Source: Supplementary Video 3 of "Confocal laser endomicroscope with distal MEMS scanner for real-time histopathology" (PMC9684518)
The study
The authors built a thin fibre-coupled confocal endomicroscope with a tiny scanning mirror in its tip, passed it through the working channel of a standard colonoscope, and filmed the colon lining of patients during routine colonoscopy, in normal, neoplastic and inflamed tissue.

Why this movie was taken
It is the hyperplastic polyp example, filmed in vivo in the rectum of a patient, with the probe tip touching the mucosa. Single greyscale panel: brightness is fluorescence of fluorescein (488 nm excitation), a dye given intravenously or sprayed on the surface (which one here is not stated); it is not a cell-type-specific marker. Each frame is a horizontal optical section, field up to about 250 × 250 µm. Captured at 16 frames per second; 77 frames, no printed clock. Frames were post-processed (phase correction, noise filtering, contrast). Movement of the endoscope, gut or patient's breathing can shift or blur the view. Scale bar 50 µm.

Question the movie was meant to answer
What tissue architecture and which individual cells can be made out in this polyp in the living patient?

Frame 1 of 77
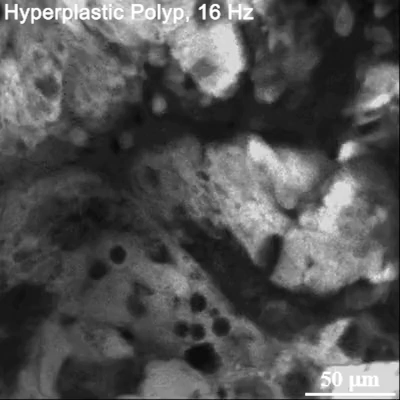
A hyperplastic polyp is a benign overgrowth of the colon lining. In normal rectum, stem cells at the crypt base supply absorptive colonocytes and mucus-secreting goblet cells, which move up to the surface and are shed. In hyperplastic polyps, histology suggests that mature cells linger and crowd, folding the upper crypt into serrations. Fluorescein fills the spaces around cells and enters some of them, whereas packed mucin usually excludes it, so contrast here reports dye access rather than cell identity. The movie lasts about five seconds, too short for cell turnover, and tests which architecture and cells can be resolved in the living patient.

The mucosa is thrown into irregular, dye-rich lobes separated by dark clefts. Crypt lumens look bright in the same paper's normal mucosa, so these clefts are more likely grooves holding dye-poor mucus or fluid, or dark epithelium, although a single optical section cannot settle their depth. In one paler sheet, sharply rounded voids about 9 to 10 µm across are probably mucin-filled goblet cells if the sheet is epithelium, which others describe as relatively bright in hyperplastic polyps (PMC3272798). The normal mucosa also shows dark round bodies of about 8 µm in the bright connective tissue between crypts, so leukocytes or stromal cells remain possible. The larger angular void beside them could be a mucus pocket. Small rounded bodies along the upper cleft may be shed epithelial cells or leukocytes. The most intensely stained patches may be dye-rich connective tissue, leaky cells or pooled dye.

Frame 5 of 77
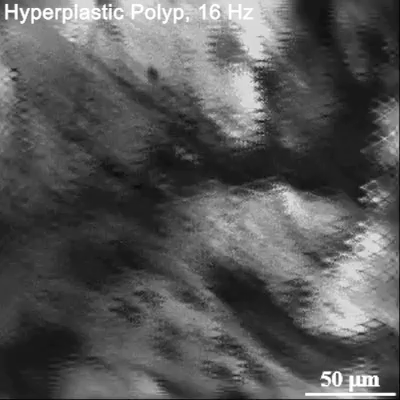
The polyp mucosa slides past the probe tip as one connected sheet, with no sign that its cells are rearranging. After barely moving at first, the lobes, the clefts and the group of probable goblet cells all shift together by roughly 30 µm within a quarter of a second. That is over 100 µm per second, whereas migrating gut epithelial cells cover only micrometres per hour (about 5 to 9 in mouse small intestine, PMC5241155). The driver is probably bowel wall contraction, breathing or slip of the probe; this view cannot separate them.

The upper cleft keeps about the same width, so the lobes neither visibly close together nor pull apart, as expected of epithelium held by junctions and underlying connective tissue. A faint remnant of one rounded body in that cleft appears to travel with its borders, weakly favouring a body attached or trapped in mucus over one drifting freely.

The round voids turn ragged because the tissue moves during each scan; this is not mucus release. Single-cell detail is temporarily lost, while lobe architecture remains readable.

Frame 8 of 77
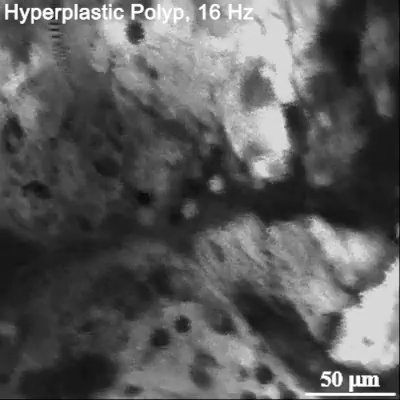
The sliding polyp mucosa slows: its lobes move about 12, 7 and then 5 µm in successive sixteenths of a second, in much the same direction. This fits a pull from the gut wall or probe that is weakening for the moment, while the cells keep their neighbours.

As the motion eases, the voids of the probable goblet cells reappear round and in the same grouping, so nothing suggests that mucin was lost. Similar voids in the darker lobe across the cleft may be goblet cells there too, although other dye-excluding cells would look alike. Along the cleft, the opposite lobe resolves into slanted bands, possibly columnar cells cut lengthwise, though fine surface folds could look alike.

Two bodies about 8 µm across stay roughly 20 µm apart and move with the cleft walls, strengthening the case that they are adherent or trapped in mucus. Shed epithelial cells and leukocytes both remain possible. The intense patch was only moderately bright when the tissue was nearly still at the start, and it brightens as it moves into a part of the field that stays brighter whatever tissue lies there, so this is not evidence of fresh dye leakage.

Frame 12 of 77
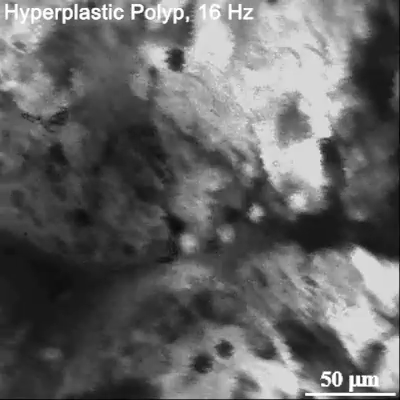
The polyp mucosa is still being carried along as one sheet: its lobes shift a further 27 µm or so in a quarter of a second, quickest in the second step. A renewed tug from the gut wall or probe fits this better than passive settling.

Three rounded bodies now line the cleft, the third brightening from a faint spot that already travelled beside the other two, and a fourth becomes distinct at the tip of the dye-rich lobe. They were therefore probably brought into the optical section by a small depth change rather than newly shed or recruited. Their nearly fixed spacing, roughly 20 to 25 µm, still favours attachment or mucus trapping.

The paired probable goblet cells keep their round voids. The dye-rich lobe looks brighter around its angular void, while the cleft stays dark; uneven brightness across the field, a change in depth or better contact is likelier than rapid leakage.

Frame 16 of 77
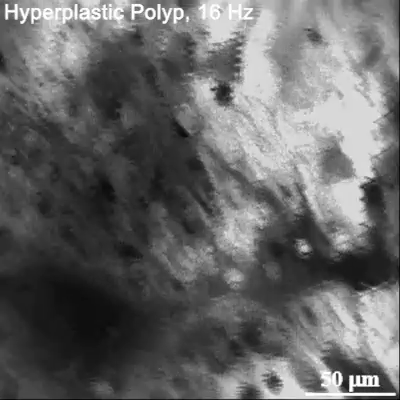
The polyp mucosa is dragged faster again: its landmarks shift about 4, 6, 8 and then 15 µm in successive sixteenths of a second, in the same direction as before. Such acceleration fits a renewed pull from bowel wall contraction, breathing or the probe, although elastic recoil cannot be excluded. The mucosa moves almost as a unit, with cleft, probable goblet cells and angular void keeping their arrangement.

The rounded bodies hold their roughly 20 µm spacing even at this speed, as expected if they are attached or held in mucus. The middle one fades without leaving its place and a dark void at the neighbouring lobe's edge disappears, while the tissue there brightens; a small tilt or depth change, with uneven brightness across the field, is enough to explain this, so neither dye loss nor mucus release need be invoked.

The streaks sharpening across both lobes run nearly along the motion, so smear may exaggerate them, and I would now hold the lengthwise columnar-cell reading more loosely.

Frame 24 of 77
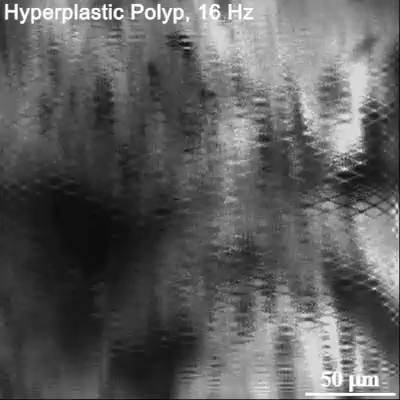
The polyp mucosa slows, nearly halts, then is swept off on a new course: it drifts a last 8 µm or so, pauses for about an eighth of a second, and then accelerates to roughly 21 µm in the final sixteenth. The new motion undoes the earlier slide along only one axis, so the tissue does not retrace its oblique path. A change in the outside force, such as breathing, gut-wall recoil or probe slip, would do this; this view cannot choose between them.

The pause gives some of the sharpest views of cells so far. Pale rims outline many small rounded profiles in the darker lobe, probably cells cut crosswise with dye around their borders. One probable goblet cell's void is sharply round and 10 µm across, and a similar void, one of the pair seen from the start, lies in the opposite lobe. That lobe's slanted bands persist while the tissue is nearly still, so smear cannot explain them; lengthwise columnar cells or fine folds both remain plausible. The rounded bodies keep their places until the fast motion blurs them, which is not evidence of shedding.

The return also brings the oblique dark cleft seen at the start back into view beyond the opposite lobe.

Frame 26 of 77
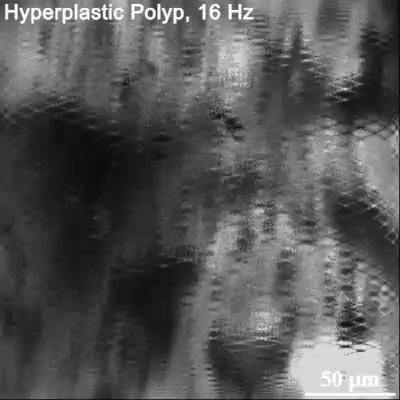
The polyp mucosa keeps sweeping in the same direction at a nearly steady speed, covering about 40 µm in an eighth of a second. The clefts and lobes shift by similar amounts and the oblique cleft keeps its width, so the tissue is being carried as a coherent sheet rather than folding or tearing. Breathing, wall recoil and probe slip still cannot be separated.

The sweep brings back the tissue that held the probable goblet cells at the start, now displaced sideways. A dark, tapering pocket opens beyond the paired voids, next to an intensely dye-filled patch; both were only partly in view in the first frame. The pocket is separate from the earlier angular void, which re-enters on its far side as a smeared dark blob. The pocket could be dye-poor epithelium or a mucus-filled groove. Small pale-rimmed round profiles near the patch are possible epithelial cells or leukocytes, but they are too distorted to identify.

The dye-rich lobes dim as the brighter patch enters; a depth change, contrast rescaling or uneven brightness across the field is likelier than dye loss in so short a time. The honeycomb along the cleft edges probably comes from scanning moving tissue, so it should not be read as cell borders.

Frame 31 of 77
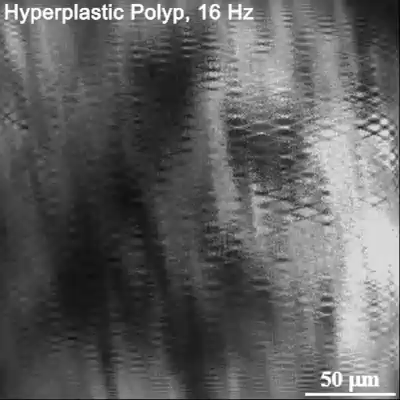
The polyp mucosa brakes, then is jerked onward in the same direction. Its lobes advance about 19, 19, 15 and 13 µm in successive sixteenths of a second, then nearly 60 µm in the last. That is close to 1 mm per second, so slip of the probe or a sudden gut-wall movement is likelier than smooth breathing.

As the tissue slows, the pocket resolves as a sharply bordered, tapering space about 45 µm wide, roughly three times the width of the earlier angular void, which lies apart from it among the smeared void group. The pale tissue beside the pocket holds elongated voids roughly 10 µm across. These match the paired round voids of the first frame in position, so motion has probably stretched them, and they have survived this whole excursion in the same grouping. The pocket is uniformly dark, unlike the bright lumens of normal crypts in the same paper, so dye-poor epithelium or a mucus-filled groove is likelier than an open crypt mouth. Alternating dark and pale bands at the lobe's edge may be secretory and absorptive cells side by side.

The final jerk smears these cells away. The intense patch occupies more of the view because it is carried in, so fresh leakage need not be invoked.

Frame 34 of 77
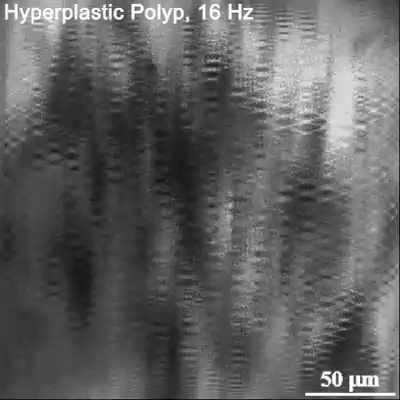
The polyp mucosa keeps travelling in the same direction, but more slowly than in the last jerk: trackable landmarks shift roughly 34 to 39 µm per sixteenth of a second. The sustained drag carries the dark pocket out of view, and still fits probe slip or gut-wall movement better than anything the epithelial cells could do themselves.

The intensely stained patch first widens, then shrinks to a short strip as its end passes through. It is therefore probably a local zone of dye-rich connective tissue, pooled dye or leaky epithelium, and its shrinkage need not mean dye washing out, although a depth change could contribute. Darker mucosa follows it, then another dark space with a pale border, possibly dye-poor epithelium or a further groove in the folded mucosa.

No goblet cell or rounded body can be identified reliably at this speed; the ladder-like texture is scan distortion, so only coarse architecture is readable.

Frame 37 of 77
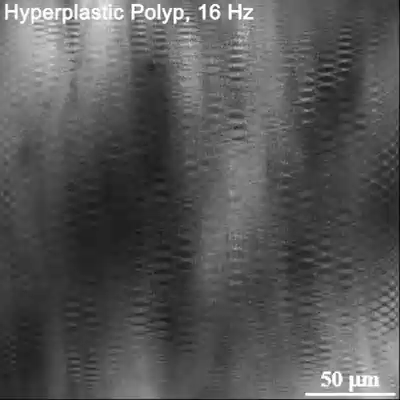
The polyp mucosa is dragged on in the same direction and keeps accelerating: the oblique border of the newest dark space shifts about 40, 50 and then 60 µm in successive sixteenths of a second, reaching roughly 1 mm per second again. A small dark spot on the opposite side first keeps pace, so the epithelium and its underlying connective tissue are probably still moving together, pulled by probe slip or a gut-wall movement.

The dark space keeps its slanted edge while more of it enters, and it now looks like a long band rather than a closed opening. A mucus- or fluid-filled groove between folds, or a band of dye-poor epithelium, becomes somewhat likelier than a single crypt mouth, although smear along the motion also lengthens it. The broad dim area beside it stays in nearly the same part of the view while the mucosa races past, so uneven illumination or probe contact explains it better than another cleft.

The intensely stained strip is carried out of view, so the overall dimming need not mean dye loss. No individual cell can be identified.

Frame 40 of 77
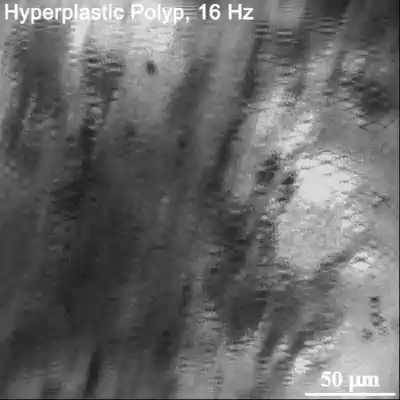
The polyp mucosa brakes after its fast slide. It peaks at about 65 µm in one sixteenth of a second, then shifts only about 30 µm in the last, in the same direction, so the pull from probe slip or gut-wall movement is easing.

As the tissue slows, a rounded, dye-rich lobe emerges, roughly 40 by 60 µm, with its most intense staining at one end and a curved dark groove along its far border. Its smeared outline was already present, so it was carried in and sharpened rather than freshly flooded with dye. It could be a fold of epithelium over dye-rich connective tissue, or dye pooled in a crypt mouth. Dark voids about 10 µm across at its edge, moving with it, may be goblet cells or small gaps.

The opposite side shows repeated slanted dark and pale bands, which fit folded epithelium, though they run nearly along the motion. A small dark spot there stays put while the mucosa slides, so it is probably debris on the probe, not a mucin void.

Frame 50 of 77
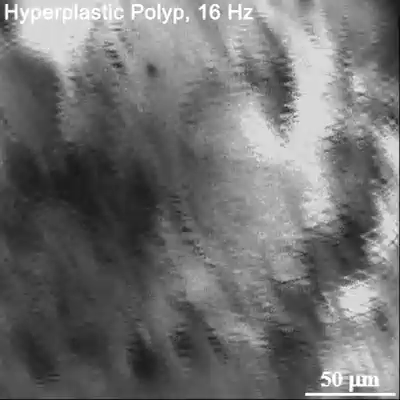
The polyp mucosa turns round for the second time: it stops its long slide within about a sixteenth of a second, shifts sideways, and is then driven back the opposite way. Its landmarks move about 20, 32, 45, 47 and then nearly 60 µm in successive sixteenths, approaching 1 mm per second, before slowing through 22 µm to roughly 14. Such abrupt to-and-fro movement fits a slipping probe or a shifting gut wall, and the tissue streaks tilt over as the course changes.

The slower tissue reveals an intensely stained ridge that forks around a tapering dark notch. A cleft about 30 µm wide separates it from another dye-rich ridge, and both travel together. This repeated folding would suit serrated epithelium. Intense staining recurs on one side of the view whichever ridge lies there, so part of it reflects uneven brightness across the field; dye-rich connective tissue or pooled dye could supply the rest.

Dark ovals beyond the ridge move with the tissue; they may be mucin-filled cells or small grooves. The fixed dark spot has not moved throughout, strengthening the case for probe debris.

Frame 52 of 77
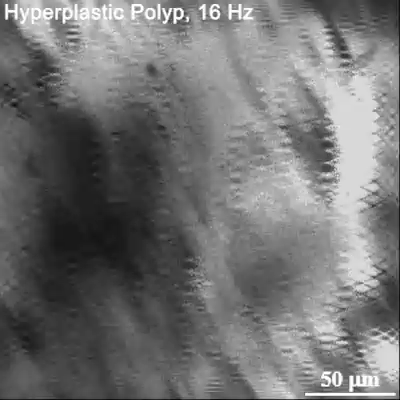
The polyp mucosa is still being dragged in the same direction, slightly faster than before: the notch of the forked ridge shifts about 20 µm in each of two successive sixteenths of a second. The ridge, notch and adjoining cleft travel together, so the epithelium is still carried as a connected sheet by probe slip or gut-wall movement.

The intensely stained lobe on the far side of the dark area loses about half its brightness over the two steps, while one arm of the fork fades only slightly and the ridge's other limb stays intense. The lobe is passing into the part of the view that stays dim whatever tissue lies there, so uneven illumination or contact explains most of its fading without dye washing out. The arm's smaller change may add a slight tilt or depth shift of the sloping fold. A dim rounded area emerging within the pale tissue could be another slope or an underlying crypt.

The comb-like ridge edge is scan distortion, not evidence of serrated epithelium, and no individual cell is identifiable.

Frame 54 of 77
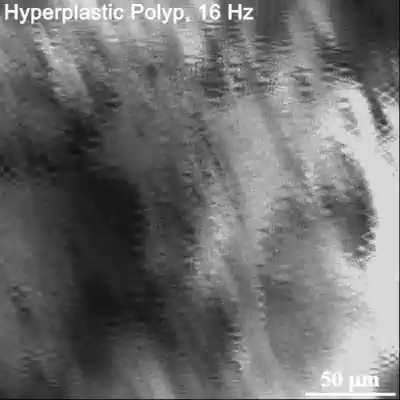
The polyp mucosa is still being hauled in the same direction at an almost unchanged speed: the notch beside the intense ridge shifts about 20 µm in each of two successive sixteenths of a second. The broad dark area keeps pace, so the epithelium remains one coherent sheet under an outside pull.

The ridge brightens and broadens into the pale tissue below the notch, while the fork's faded arm dims a little further and then only partly recovers. Neighbouring parts of one fold changing differently within an eighth of a second argues against dye washing in or out. It fits sloping dye-rich connective tissue or pooled dye shifting in depth, combined with uneven brightness across the field. The mucosa on the far side keeps dimming as it moves deeper into the dim part of the view.

The dim rounded area moves with the tissue and becomes a clearer oval, roughly 40 µm wide, with a sharp border along one side. It is probably epithelium of a crypt or fold cut obliquely beside dye-rich connective tissue, but no lumen or single cell is resolved, so a deeper groove remains possible.

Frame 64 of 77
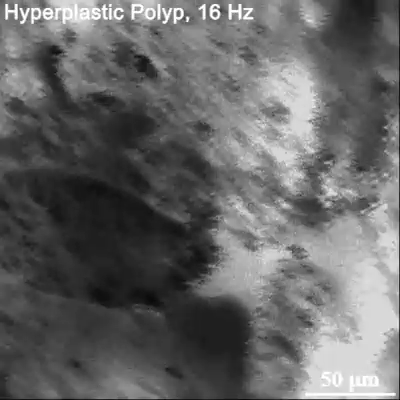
The polyp mucosa slows unevenly: its landmarks drop from about 16 to 6 µm per sixteenth of a second, surge briefly to 10, ease to about 5 and pick up to nearly 10 again, on a more oblique path. The pull from the gut wall or probe is weakening in fits and starts but has not stopped.

The slower motion resolves the epithelium's architecture. Part of the broad dark area I treated mainly as a cleft or deeper tissue is now a smooth-edged oval, about 75 µm across and at least 105 µm long, containing small darker spots. It resembles the dark crypts, roughly 100 µm wide and set in brighter connective tissue, of the same paper's normal mucosa, so it is probably a crypt or epithelial lobe cut across. Unlike those crypts it shows no bright central lumen, so a mucus-filled pocket remains possible. A second dark lobe adjoins it, and intense stain fills the wedge between them, strengthening the case for dye-rich connective tissue between crypts, though pooled dye could look alike.

Dark bodies about 10 µm across, with a smaller one in that wedge, travel with the tissue; they could be goblet cells, leukocytes or other stromal cells. Renewed motion then stretches them into slanted streaks.

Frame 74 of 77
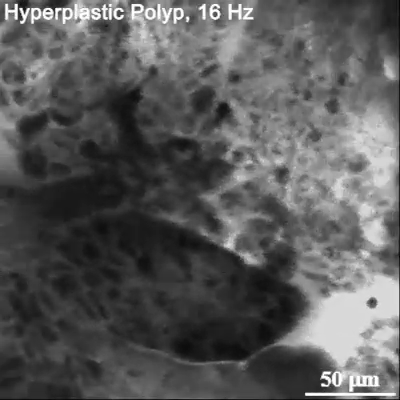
The polyp mucosa is coming to rest, slowing from about 10 to 3 µm per sixteenth of a second and creeping more sideways, so its cells become readable as the pull from gut wall or probe eases.

The dark oval now contains many small rounded and elongated dark profiles, about 6 to 10 µm across, crowded toward one end. This weakens the mucus-pocket reading and favours epithelium, probably goblet cells with dye-excluding mucin among absorptive cells, although no central lumen is resolved. A thin dye-rich line follows its border, probably a narrow extracellular seam against the adjoining lobe.

Across the border, pale-rimmed voids roughly 12 to 17 µm wide are likely goblet cells. Smaller bodies scattered through the dye-rich tissue may be leukocytes or stromal cells. The body in the intense wedge becomes round, about 6 µm across, so a small leukocyte or red cell is likelier than a goblet cell. The wedge looks uniform, which revives pooled dye over connective tissue, though saturation could hide texture.

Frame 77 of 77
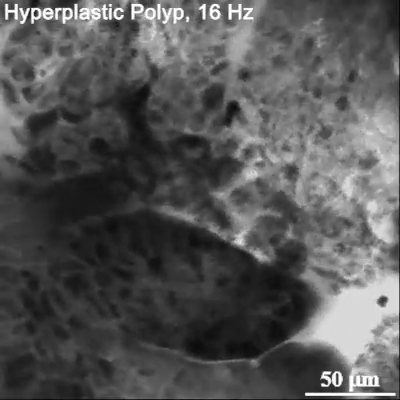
The polyp mucosa has nearly come to rest: the whole sheet drifts only about 6 µm over three sixteenths of a second, so outside forces on the tissue have almost ceased. The oval, its dye-rich seam and the epithelium beyond it shift together, with no visible cell rearrangement.

The small body in the intense wedge keeps its distance from the oval's tip. It is therefore probably held in tissue or mucus; a red cell in flowing blood is unlikely, though fluid carried with the mucosa could also hold it. The wedge's edge at that tip looks graded, perhaps a sloping epithelial border.

Most voids of the probable goblet cells keep their grouping. One turns ragged, more likely from a small depth or scan change than mucus release. The movie ends with lobed epithelium, probable goblet cells and small unidentified cells readable, but without a clearly resolved serrated crypt lumen.

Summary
The polyp's mucosa behaves as a cohesive tissue: epithelial cells, probably including mucin-storing goblet cells, form folded lobes. Fluorescein shows where dye gains access, so mucin stores and dye-poor cells look dark while connective tissue, extracellular spaces and dye pools probably look bright.

At 0 s, dye-rich lobes border dark clefts, and round voids mark probable goblet cells. By 0.9 s an outside pull drags the sheet along obliquely; it pauses at about 1.1–1.2 s, giving a sharp view of cells, and is then swept off on a different course. Near 1.7 s this brings the first frame's paired voids back, still in the same grouping. From about 1.9 to 2.3 s the sheet reaches roughly 1 mm per second at times, far beyond cell migration, so gut-wall movement or probe slip must dominate. Near 2.5 s it reverses again and is driven back almost as fast until about 2.8 s, then carries forked, intensely stained ridges past around 2.9–3.3 s. Brightness changes there largely follow position in an unevenly bright field, with some possible depth change.

Motion eases from about 3.4 s, and from about 3.6 s a dye-poor oval comes into view beside lighter tissue; by 4.2–4.75 s it shows many small dark profiles. No cell division, migration, shedding or mucus release was demonstrated.

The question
The movie answers it partly. Frame 1 shows irregular lobes, clefts and discrete round voids 9 to 10 µm across, probably goblet cells. Frames 18–20 show many small rounded profiles in a darker lobe. Frames 74 and 77 show an oval probable crypt or epithelial lobe, a thin dye-rich border, crowded small profiles and further probable goblet cells. Frames 12 to 20 also resolve small rounded bodies in a cleft, but not their identity. During fast motion, as in frames 34 and 52, only coarse architecture survives.

Lobed, folded epithelium is compatible with a hyperplastic polyp, but the star-shaped crypt opening described for this lesion in other endomicroscopy (PMC3272798) is not clearly resolved, nor is a serrated lumen. The same paper's normal mucosa shows regular dark crypts with bright central lumens in bright connective tissue; the polyp lacks that regular pattern. Absorptive cells, leukocytes and stromal cells cannot be identified confidently with fluorescein alone.

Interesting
1. The round voids of frame 1 sit in a pale sheet, whereas the final oval is dark inside a thin bright seam. The oval resembles the dark crypts of normal mucosa. The pale sheet could be bright polyp epithelium with goblet cells, or connective tissue holding dye-excluding cells, since similar dark bodies of about 8 µm lie between normal crypts. I have low to moderate confidence in the goblet reading. Depth stacks and a matched biopsy stained for MUC2, CD45, cytokeratin and laminin would test it.

2. Rounded bodies roughly 6 to 10 µm across keep about 20 to 25 µm spacing in the moving cleft (frames 8–20). They could be shed epithelial cells or leukocytes held in mucus. I am fairly confident they travel with the tissue, but not of their identity. Cytokeratin, CD45 and cleaved caspase-3 staining of gently collected mucus and a biopsy would separate these.

3. Intense staining recurs along ridges and fills the final wedge, which holds a body about 5 to 6 µm across. Part of the intensity comes from the field itself: one lobe fell almost fourfold in brightness within a third of a second (frames 49–54) as it crossed into a persistently dim zone. Pooled surface dye, leakage or dye-rich connective tissue could supply the rest; I am unsure which. A flat-field correction, then timed imaging after intravenous versus sprayed dye with rinsing and depth stacks, would help.

